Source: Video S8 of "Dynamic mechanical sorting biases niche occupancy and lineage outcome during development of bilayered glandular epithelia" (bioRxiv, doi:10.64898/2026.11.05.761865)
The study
The authors film mouse gland explants and organoids, follow single nuclei, and test how cell position, cell mechanics and cell identity relate in epithelia with an outer basal and an inner luminal compartment.

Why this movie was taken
It gives close-up views of mammary organoids, grown in Matrigel from sorted basal cells of adult mice, after lineage commitment. No treatment is mentioned. NLS-mKate2 labels nuclei (apparently magenta); Hes1-emGFP (apparently green) reports Notch activity and is used as a marker of luminal commitment. There are two side-by-side panels, each showing part of an organoid at its edge; black is outside the organoid. The text at the bottom of each panel is the authors' own label, and yellow arrows mark cells they chose. Organoid time-lapses were taken by light-sheet microscopy, with one stack every 5 min; the printed clock (hours:minutes) runs from 00:00 to 08:00. The day of culture at time zero is not stated for this movie. Scale bars 25 µm.

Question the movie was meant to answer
How do individual cells behave over time relative to the outer and inner compartments of the organoid?

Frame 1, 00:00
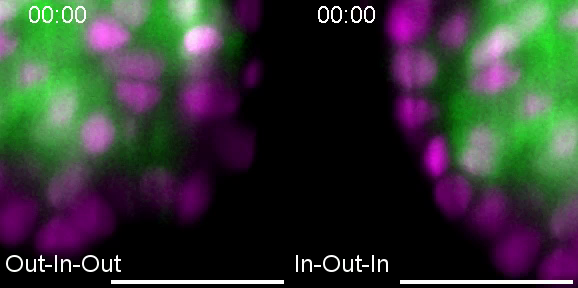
This mammary organoid, about five days in culture, grew from sorted adult basal cells, yet it has already rebuilt both compartments of the gland: an outer basal layer facing the Matrigel and an inner luminal mass. The two views overlap, so they show one organoid from either side of its edge. In the mammary gland, basal cells are contractile, bind matrix through integrins and normally express p63 and keratins 5/14, while luminal cells sit inside, joined to one another. Notch receptors activated by ligands on neighbouring cells switch on targets such as Hes1, and Notch signalling drives luminal fate. Basal cells taken out of the gland and grown as organoids regain the capacity to make luminal cells (PMC12084385), which explains how one sorted population could yield both.

Here Hes1-emGFP is strong across the interior and weak or absent in the outermost cells, whose NLS-mKate2 nuclei form a rim, most clearly as a nearly single row in the In-Out-In view. Some nuclei along that rim are elongated parallel to the surface, consistent with cells spread on matrix. The interior reporter signal is diffuse and uneven, so Notch activity probably varies between cells, though blur prevents assigning it to each nucleus.

The authors' labels announce excursions between compartments, but none is visible yet. The test is whether committed cells stay put, or cross and return, and whether Hes1 changes with position.

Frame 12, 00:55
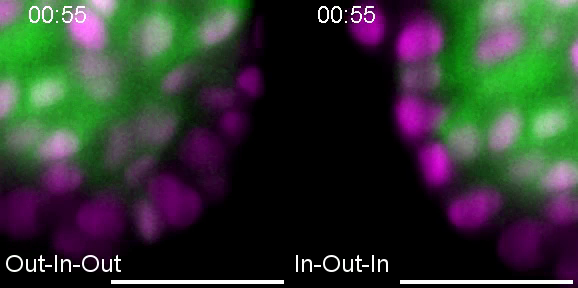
Cells in both views are moving and exchanging neighbours within minutes, yet the two compartments stay distinct, so tissue order here doesn't depend on frozen cell positions. In the Out-In-Out view, a nucleus stretched along the inside-outside axis at the luminal border shifts outward by about 4 µm between 00:20 and 00:45. A paler nucleus with some Hes1-emGFP overlap stays wedged among basal nuclei at the surface through 00:55. Radial stretching suggests these cells are squeezing between neighbours, probably through actomyosin contraction and adhesion remodelling, although passage through the optical plane could contribute.

The In-Out-In view shows a much steadier outer row while interior nuclei move and change shape, as expected if matrix adhesion anchors basal cells. One nucleus in that row remains paler than its neighbours, so the outer row may hold a Hes1-positive cell, though overlapping interior signal could mimic this. No complete crossing and return has been shown, and no lasting Hes1 switch is evident.

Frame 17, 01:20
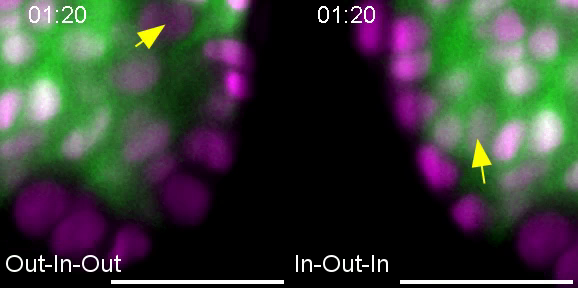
The authors' tracked cell in the Out-In-Out view is now making its inward move. A nucleus appears near the outer margin at about 01:00, beside a strongly Hes1-positive cell, lengthens inward at 01:05 and lies about 5 µm deeper by 01:10, reaching about 6 µm by 01:20 with reporter-positive tissue between it and the surface. The stretching could be one nucleus squeezing or two overlapping ones, so the link to the outer position is likely but not certain. Hes1-emGFP over the nucleus does not rise as it enters the luminal side; it falls to about half, probably because it leaves its bright neighbour. Position has therefore changed before any visible Notch response. Reporter production and maturation would add delay, so this doesn't exclude early signalling. Most neighbours don't shift inward with it, which argues against simple drift; probably the cell loosens its matrix contacts and squeezes between luminal cells.

In the In-Out-In view, the arrow first picks out a faint, pale nucleus at 01:20, still inside among Hes1-positive cells. Below it, basal nuclei have separated and weak reporter signal reaches nearly to the surface, a possible route outward. The pale nucleus I noted in the outer row faded by 01:10, and a Hes1-low one occupies that place, so it isn't evidence of a stable Hes1-positive resident.

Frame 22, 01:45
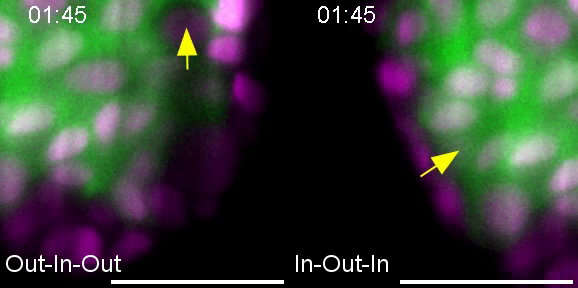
The inward move of the Out-In-Out cell has stopped. Its nucleus drifts about 3 µm back toward the surface while the outer nuclei beside it largely hold position, so it is moving relative to its neighbours. Those basal nuclei still lie between it and the margin, so this isn't yet a return. Its Hes1-emGFP overlap stays low, with no visible Notch response so far.

In the same view, two well-defined basal nuclei are replaced between 01:35 and 01:40 by a faint patch of NLS-mKate2 about 9 by 12 µm. One of these cells may have entered mitosis, spilling the reporter as its nuclear envelope broke down. The total nuclear reporter there falls by about 40%, however, so at least part of the loss is probably cells leaving the optical plane, and daughter nuclei would decide.

The In-Out-In cell, now barely visible, edges about 4 µm obliquely toward basal nuclei that look thinner, perhaps stretched or displaced by rearrangement. The gap I proposed as its route now holds a different pale nucleus, so that suggestion is weakened.

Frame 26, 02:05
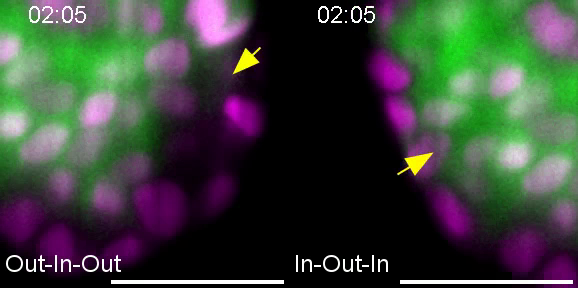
Both tracked cells are now moving outward, and the In-Out-In cell reaches its destination: by 02:05 its nucleus has travelled about 4 µm from the luminal border and sits in the outer row between two basal nuclei. The basal nucleus that was flattened along that stretch has become shorter and moved aside, so neighbours make room as the cell inserts. Basal retraction, pulling by the incoming cell, or both could drive this. The nucleus is hardly visible until 01:55, so its identity rests partly on the authors' tracking. Hes1-emGFP over it drops by almost half between 01:45 and 02:05, though it stays above that of most basal nuclei. A stable GFP would hardly decay so fast; more likely the nucleus has left the blurred glow of its luminal neighbours, so this isn't evidence that Notch switched off.

The Out-In-Out cell is apparently returning, marked about 9 µm away between bright basal nuclei near the margin. Its nucleus is very faint and unmarked at 01:50–01:55, so this link also rests on the authors' tracking.

Nearby, two small nuclei appear around the suspected mitosis, but one fades by 02:05, so division remains unconfirmed.

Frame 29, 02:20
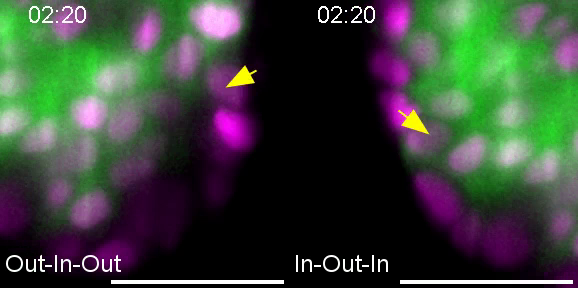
The Out-In-Out cell has now returned to the outer compartment. Its NLS-mKate2 nucleus, barely detectable at 02:05, becomes clear from 02:10 and by 02:15 fills a place in the basal row, which strengthens the authors' tracking. It and the bright basal nucleus beside it then shift together, but only by about 1 µm, so mechanical coupling between them is possible rather than shown. Hes1-emGFP over it remains low, though above the almost reporter-free neighbour, so this brief inward visit produced no visible Notch response. The nucleus brightens as other basal nuclei fade, so part of its emergence could be movement through the optical plane.

The In-Out-In cell stays near the surface but slides about 2–3 µm along it. By 02:20 the mark lies on the paler, inner side of what may be two overlapping nuclei, so re-entry may be starting but isn't established. Hes1-emGFP overlap persists and is slightly stronger than at 02:05.

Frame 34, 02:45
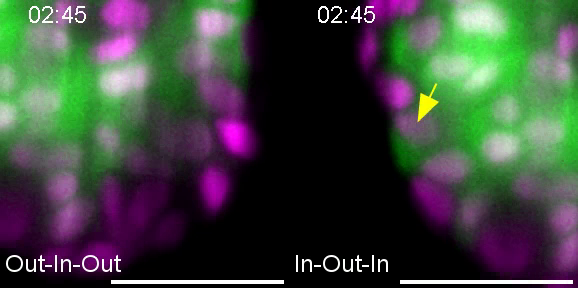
The returned Out-In-Out cell is settling into the basal row. The authors stop marking it after 02:25, but a nucleus in its place stays against the same bright neighbour, narrows along the surface, then tilts by 02:45. Its Hes1-emGFP overlap is modest, still far below that of strongly positive luminal cells, but not absent as in the neighbour. Beyond that neighbour, another basal nucleus emerges by 02:25 and slides roughly 5 µm along the margin, opening a gap between them. Basal cells therefore also rearrange within their layer, probably by remodelling matrix and neighbour contacts. The neighbour never dims or condenses, so division is a poor explanation.

The re-entry I suggested for the In-Out-In cell has not followed: its faint nucleus remains outside and edges another 1–2 µm outward. From 02:30 Hes1-emGFP becomes clearer right at the margin beside it, between basal nuclei, and rises a little over the nucleus. The reporter-positive cell body there could belong to this cell or a neighbour, but either way surface exposure has not visibly extinguished Hes1. A second pale nucleus also shifts about 3 µm toward the border, so several luminal-like cells may be jostling here.

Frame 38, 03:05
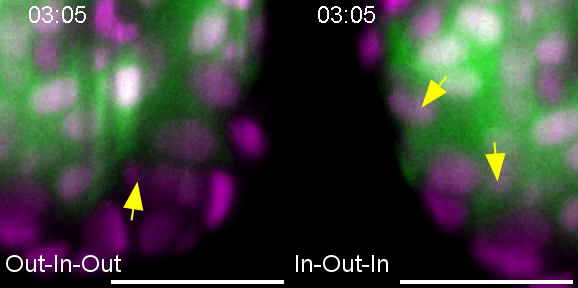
The In-Out-In cell is still on its outward visit and gaining surface exposure: its pale nucleus slides 2–3 µm along the margin as the basal nucleus beside it shrinks from view by 03:05. That neighbour has probably shifted out of plane or been displaced. Hes1-emGFP persists over the visitor, somewhat stronger than when it arrived, so an hour at the surface has not visibly ended its Notch response.

In the Out-In-Out view, the nucleus I followed as the returned cell rounds up and separates from its bright neighbour by about 2 µm, so any coupling is loose. Hes1-emGFP over it has roughly doubled since 02:15, to near half that of strong luminal nuclei. This could be a late response to its visit, glow from adjoining luminal cells, or a different nucleus in the same place, because the authors no longer mark it. Deeper, a strongly Hes1-positive nucleus changes from broad to narrow and radially stretched, consistent with squeezing, although overlapping nuclei may have separated. Near it, compact NLS-mKate2 nuclei in a reporter-poor pocket become clumped and irregular, possibly dying or deformed; retained reporter argues against mitosis.

The authors now mark a Hes1-low nucleus near the luminal border and, in the other view, a faint interior one. Neither has yet crossed.

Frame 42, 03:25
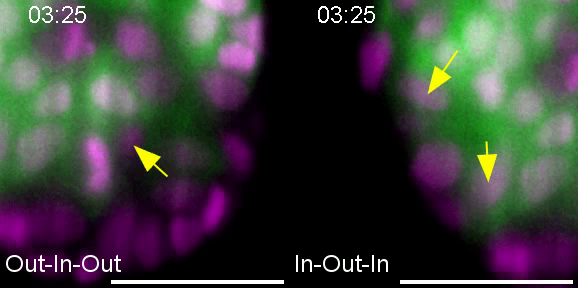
The newly tracked Out-In-Out cell is now pushing into the luminal compartment. Its nucleus moves about 5 µm inward in 20 min, while the pale nucleus beside it stays put, which argues against drift. It is round at 03:10, stretched radially by 03:15–03:20 and faint among Hes1-positive cells at 03:25. That sequence fits squeezing through a tight gap, probably by actomyosin contraction, though the fading also suggests it is leaving the optical plane. Its Hes1-emGFP overlap stays low, as in the first visitor.

The In-Out-In visitor may be starting its return: its pale nucleus shifts 2–3 µm away from the margin, still with reporter overlap, but remains close to the surface. The second marked cell there becomes clearer and radially elongated beside a widening gap between basal nuclei, without crossing yet.

The narrow Hes1-positive nucleus noted earlier gives way to two dimmer ones within 5 min, without reporter dispersal; separating overlapped nuclei explain this better than division.

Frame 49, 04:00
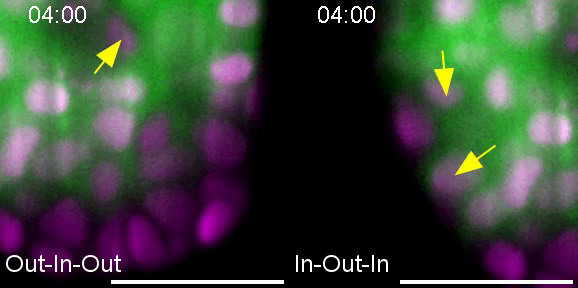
Cells are exchanging places across the border. The first In-Out-In visitor returns: its pale nucleus moves about 2.5 µm inward by 04:00, while a basal nucleus slides some 6 µm along the margin and covers its outer side. The second marked cell moves outward 4–5 µm, mostly between 03:35 and 03:50, to the place that basal nucleus is vacating. Basal sliding probably opens and closes room at the surface, keeping the outer layer nearly covered. Both cells keep Hes1-emGFP overlap, so neither excursion visibly ends Notch activity.

The Out-In-Out cell fades after 03:30. The mark reappears at 03:55 on a faint nucleus about 13 µm deeper, at the rim of a reporter-poor pocket inside the luminal mass that could be a small forming lumen or a group of Hes1-low cells. This nucleus has less Hes1-emGFP overlap than most luminal neighbours but clearly more than the marked cell had at 03:10–03:25. It is either the same cell after a fast, unseen migration, now surrounded by more reporter, or another cell. Near the flank, a narrow Hes1-low nucleus moves about 8 µm outward and rounds up, consistent with release from a tight passage.

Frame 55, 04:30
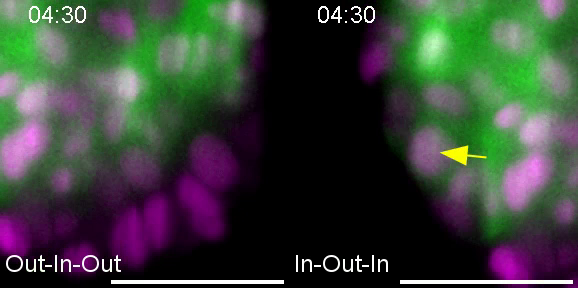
The second In-Out-In cell completes its outward crossing. Its nucleus moves about 4–5 µm, mainly after 04:10, outward and along the margin, rounding as it reaches the surface. The basal nucleus that slid over the first visitor fades nearby by 04:30, so surface places keep changing hands, though it may only have left the plane. The first visitor stays one row inside. Both keep Hes1-emGFP overlap, so position still doesn't visibly reset Notch activity.

The deep nucleus marked in the Out-In-Out view, last marked at 04:15, stretches obliquely at 04:10–04:20 along the rim of the reporter-poor pocket, then shortens. It may be squeezing between luminal cells or lining that space, and its return is not shown. Near the flank, an unmarked outer nucleus moves about 7 µm inward and looks paler at the border as surrounding Hes1-emGFP increases; basal nuclei outside it shift only 2–3 µm and become a tighter, radially elongated row. Crowding or contraction in the basal layer could be pushing it inward.

A Hes1-positive cell near the surface brightens sharply within 10–15 min, too fast for new Notch-driven transcription to be the likely cause; entry into the plane or rounding fits better.

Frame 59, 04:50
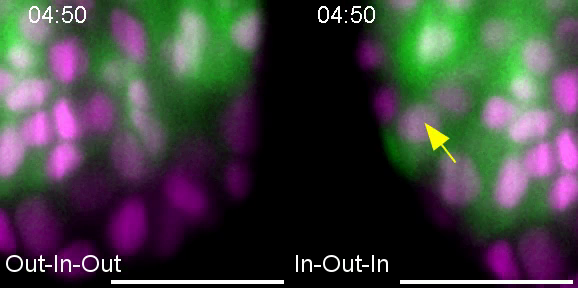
The second In-Out-In visitor is travelling along the outer layer: its nucleus slides about 4 µm along the margin while the pale nuclei on either side stay nearly still, so the movement isn't drift. From 04:40, Hes1-emGFP also reaches the very edge as a thin crescent outside the nucleus. This is either the visitor's own cell body on the matrix or a reporter-positive neighbour spreading into the gap. By 04:50 a Hes1-low basal nucleus becomes clear just ahead of the visitor, perhaps closing over the surface, but no return has happened yet.

Near the flank, the tight basal row loosens within 20 min. Its narrow nuclei give way to fewer, rounder ones, so the crowding was probably brief, though some have left the plane.

Deep among luminal cells, several compact nuclei brighten together in NLS-mKate2 within 10–15 min. Their Hes1-emGFP overlap is as strong as that of many luminal nuclei, so they are probably luminal cells moving into view rather than Notch-low cells. One larger nucleus beside them does have about half their reporter overlap, which hints that Notch activity in the interior is not uniform.

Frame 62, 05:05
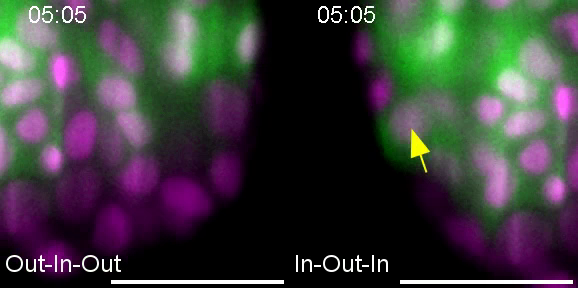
The second In-Out-In visitor remains outside: its nucleus edges about 1 µm toward the margin and becomes fainter, with Hes1-emGFP still around it and in the crescent beyond. The basal nucleus I thought might close over it instead moves about 2 µm away along the edge, so that suggestion is weakened. The visitor keeps its access to the surface, with no return or visible Notch shutdown.

Deeper, a broad Hes1-low nucleus shifts about 4 µm obliquely outward and grows clearer. The bright nucleus beside it narrows to a sliver by 04:55 and has almost vanished by 05:00, while two compact neighbours also shrink. The incoming cell is probably displacing and squeezing the group as it passes, though drift through the optical plane would also narrow several nuclei together. The small bright nucleus left nearest the border could be condensing in a dying cell, but no fragments appear.

Nearby, a narrow radial nucleus rounds up within 10 min, consistent with deformation by crowding that reverses, and another Hes1-low nucleus emerges at the border, probably from another plane.

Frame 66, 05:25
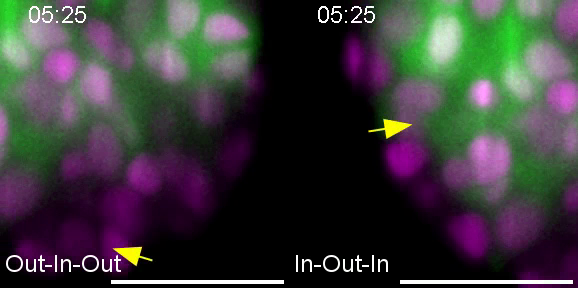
The outer layer is closing beside the second In-Out-In visitor. The Hes1-emGFP crescent at the edge shrinks after 05:10 and is gone by 05:25, while from 05:20 a Hes1-low basal nucleus appears along the margin in the place the crescent held. A basal cell has probably slid in from another plane, not along from the one I considered earlier. The visitor's nucleus moves only about 1 µm and blurs into the pale nucleus beside it, which is the first visitor shifting outward, so the second visitor's own return may be starting but isn't shown. Reporter still surrounds both.

The deeper Hes1-low nucleus in the Out-In-Out view continues about 4 µm outward by 05:20, rounding as it nears the border, while the nucleus beside it barely moves, so this is real migration. It then dims, probably leaving the plane. The small bright nucleus near it fades without fragmenting, which weakens my suggestion of cell death.

The authors now mark a Hes1-low basal nucleus at the surface. Another nucleus emerges just inside it, but no inward move has begun.

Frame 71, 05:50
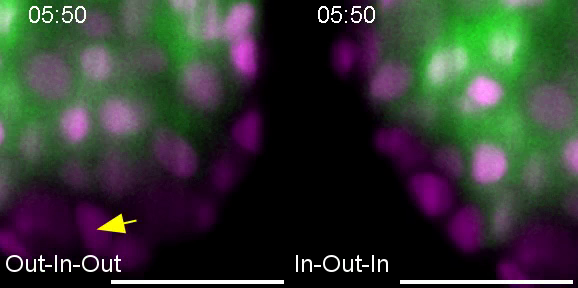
The second In-Out-In visitor is now shut inside again, completing its out-and-back trip as far as the frames allow. Its nucleus moves inward by only about 1–2 µm by 05:35, when the authors stop marking it, and leaves at most a faint, Hes1-positive patch behind the outer row. The basal layer does much of the work: a nucleus between two basal neighbours becomes clear by 05:35, and the round one beside the visitor elongates along the margin by 05:45. These cells are probably spreading on matrix to close over it.

As one cell goes in, another comes out. The pale nucleus beside it, which I can follow back to the first visitor one row inside, slides about 4–5 µm outward by 05:40 and now sits at the margin between basal nuclei. If that link holds, the same cell has surfaced twice. Hes1-emGFP over it drops by nearly a third as it reaches the edge, as on its first visit, so the reading probably depends on how much luminal tissue surrounds the nucleus, not only on its own Notch activity.

The marked Out-In-Out cell begins moving inward, by about 4 µm obliquely. Its nucleus narrows radially at 05:40–05:45, consistent with squeezing, but remains among basal nuclei with no visible Hes1.

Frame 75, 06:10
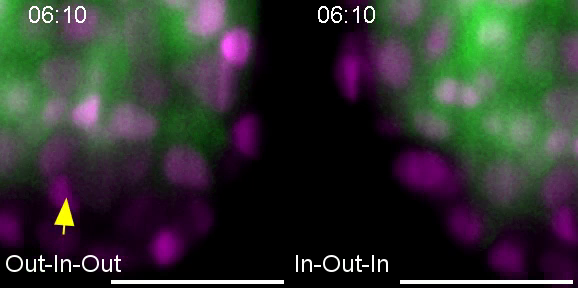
The marked Out-In-Out cell continues into the luminal border: its nucleus moves about 6–7 µm obliquely, roughly 5 µm of it inward. At 06:00 its broad profile gives way to two narrow nuclei side by side. The marked one stays compact while the other becomes paler and disappears by 06:10. NLS-mKate2 doesn't disperse beforehand, so two overlapping nuclei sliding apart explain this better than division, and the cell's identity across that step rests on the authors' tracking. It remains Hes1-low. Meanwhile a bright basal nucleus emerges at the surface nearby, suggesting replacement, though it may have come from another plane.

In the In-Out-In view, the basal layer covers two places where Hes1-positive cells had reached the margin. One basal nucleus lengthens beside a pale nucleus, and another fills a gap by 06:05. Between them, a third slides about 3 µm along the margin and broadens, probably spreading as a neighbour fades. Covering one opening may therefore thin the layer elsewhere. Hes1-emGFP persists inside.

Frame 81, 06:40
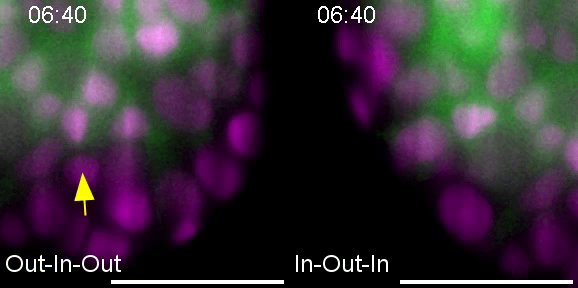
The marked Out-In-Out cell has passed through a tight stretch and settled just inside the basal layer. Its nucleus stays narrow until 06:20, rounds by 06:25, and ends about 3 µm deeper, directly beneath Hes1-positive cells. Rounding fits release from squeezing, and the inward move then nearly stalls. It remains Hes1-low, so as in earlier visitors, position changes without a visible Notch response.

A bright, unmarked basal nucleus beside it barely moves until 06:30, then travels about 6 µm obliquely inward in 10 min, widening and tapering inward, although a dim nucleus overlapping it may create the taper. Meanwhile the paler nucleus next to it drifts about 4 µm outward. These opposed movements rule out simple drift and suggest that cells slip past one another.

In the In-Out-In view, the covering basal layer reopens. Two overlapping basal nuclei separate by 06:20; one shrinks from view, the other slides away along the margin, and a pale, Hes1-overlapped nucleus broadens and edges about 2 µm toward the surface. The cover I described is therefore short-lived.

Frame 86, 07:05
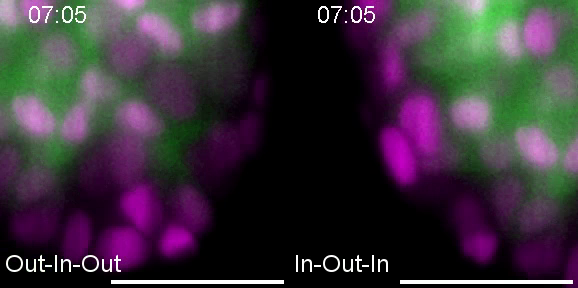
The outer layer in the In-Out-In view is becoming two nuclei deep in one place. The broad nucleus that was edging toward the surface gives way at 06:45–06:50 to two. By 07:00 both are bright, Hes1-low and elongated side by side along the margin. No NLS-mKate2 dispersal precedes this, so overlapping cells coming apart or into the plane explain it better than division. Losing stable GFP within 20 min is also unlikely. My earlier reading of that nucleus as luminal-like is therefore weakened, because interior reporter probably overlapped a basal cell. Next to the pair, the large round basal nucleus dims as a compact one appears at the margin, leaving sparse cover between.

The marked Out-In-Out cell is last marked at 06:40. A Hes1-low nucleus near its place stretches radially by 06:55, then fades, so its return isn't shown. The bright basal nucleus that had been moving inward goes about 2 µm further by 06:50, then slips back almost as far, so its incursion has stalled. Beside it, a bright nucleus separates from a paler one and rounds up at the surface.

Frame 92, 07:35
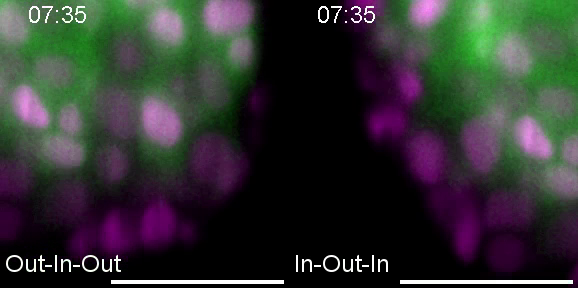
The basal layer is flattening back towards a single row in both views, by cells sliding past one another. In the In-Out-In view, the stacked Hes1-low pair comes apart from 07:15: one nucleus shifts about 4 µm along the margin, the other about as far the opposite way, into the sparse stretch. The second nearly vanishes at 07:30, so its identity is uncertain. The compact nucleus beyond lengthens along the margin, probably spreading on matrix as the gap closes.

In the Out-In-Out view, the unmarked basal cell whose incursion had stalled now backs out. Its nucleus moves about 3 µm outward and rejoins the row by 07:25–07:35, still Hes1-low. Renewed matrix adhesion could pull it back.

At the flank, Hes1-emGFP reaches the edge from 07:10, and a pale nucleus appears there by 07:30, so cover remains incomplete. Just inside, a nucleus clear at 07:05 is replaced within 5 min by a dim, rounded area about 10 µm across that lasts about 15 min. Its NLS-mKate2 haze is more than twice that of the adjacent cytoplasm, which a lumen would not hold, so a mitotic cell with dispersed reporter is the likelier reading. No clear daughter pair has followed, so division remains unconfirmed.

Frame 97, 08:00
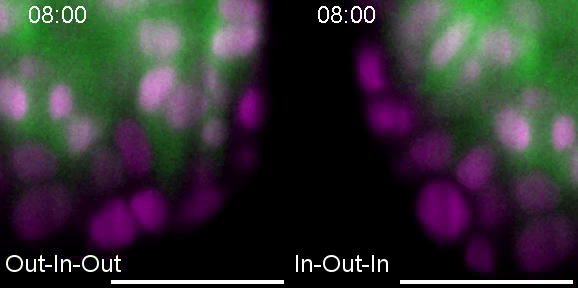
The organoid ends the movie with both compartments intact, although cells are still changing places inside them. In the Out-In-Out view, a strongly Hes1-positive cell draws its nucleus about 5 µm inward, mostly after 07:45, and the nucleus turns from one tilt to the opposite. A wedge of Hes1-emGFP remains pointing at the basal row, so the cell may keep an outward process while its nucleus retreats, though a neighbour could own the wedge. Beside it, a Hes1-low nucleus appears within 10 min, stretched radially at the border. It could be squeezing inward or arriving from another plane.

The outer layer improves its cover at the flank: a basal nucleus brightens against the margin from 07:45, outside the reporter-positive tissue. Two pale nuclei become clear side by side from 07:40, next to where the hazy cell lay. They would fit daughters of a division, but neither can be traced back to it. Below, two overlapping nuclei separate, the paler one ending deeper and the Hes1-low one nearer the surface, though one pair can't show sorting by state.

In the In-Out-In view, a large, round basal nucleus fills the thin stretch by 07:50, but others remain behind it, so the return to one row is only partial.

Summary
The mammary organoid, about five days in culture and seen in two overlapping views, keeps a Hes1-low basal layer around a mostly Hes1-emGFP-positive luminal mass for eight hours while cells continually rearrange. Adhesion to Matrigel, junctions between cells and actomyosin contraction probably maintain this order and drive the movement, but none is labelled.

One outer cell moves inward between 01:00 and 01:20 and is back in the basal row by 02:15. Two pale, Hes1-overlapped cells go the other way. The first reaches the surface by 02:05, lies one row inside by 04:00 and, if I follow it correctly, surfaces again by 05:40. The second arrives by 04:30, and basal cells close over it between 05:25 and 05:50. Another marked basal cell enters the luminal border between 05:50 and 06:40, without a visible return.

Basal nuclei slide along the margin, opening and covering gaps. They crowd radially near 04:30, stack around 07:00 and partly return to one row by 08:00. Two mitoses are suspected (01:40 and 07:10), but no division is confirmed.

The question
Committed cells are mobile. Some cross between compartments for about one to two hours and then return, without a lasting switch in reporter state that the movie can show. Hes1-emGFP over the first In-Out-In nucleus falls by about half at the surface, recovers inside and falls again when it resurfaces. That tracks position too quickly for stable GFP and probably reflects surrounding glow. The movie answers the question partly. The Out-In-Out trip shows best at 01:00, 01:20 and 02:15, although its nucleus is nearly lost at 01:50–01:55. The first In-Out-In trip shows at 01:20, 02:05 and 04:00; the second at 03:05, 04:30 and 05:25–05:50, its end inferred from basal covering. The later Out-In-Out tracks are incomplete. These are selected cells in one organoid, so they don't show how common return is or what causes it.

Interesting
1. Basal cover repeatedly opens and closes (03:50–04:00, 05:25–06:20, 07:15–07:50). Basal spreading could help exclude luminal cells from matrix. I'm moderately sure of the rearrangement, less of its role. Membrane-labelled 3D imaging with acute blockade of integrin or myosin would test it.

2. The nucleus followed as the returned Out-In-Out cell gains Hes1-emGFP overlap, roughly doubling between 02:15 and 03:05. It could be a delayed response to the visit, a luminal neighbour's glow or a swapped nucleus, and I'm unsure which. A few interior nuclei also have low overlap (04:45–05:05). Tracking in 3D followed by p63, K8 and K14 staining would decide identity, and a destabilised Hes1 reporter would show whether stable GFP hides brief Notch changes.

3. Nuclei narrow radially and then round up (03:10–03:20, 06:00–06:25), and basal nuclei become a tight radial row near 04:30. Crowding or squeezing could deform them, but overlap and plane changes make this tentative. 3D nuclear segmentation, laser ablation of neighbours and myosin inhibition would test it.

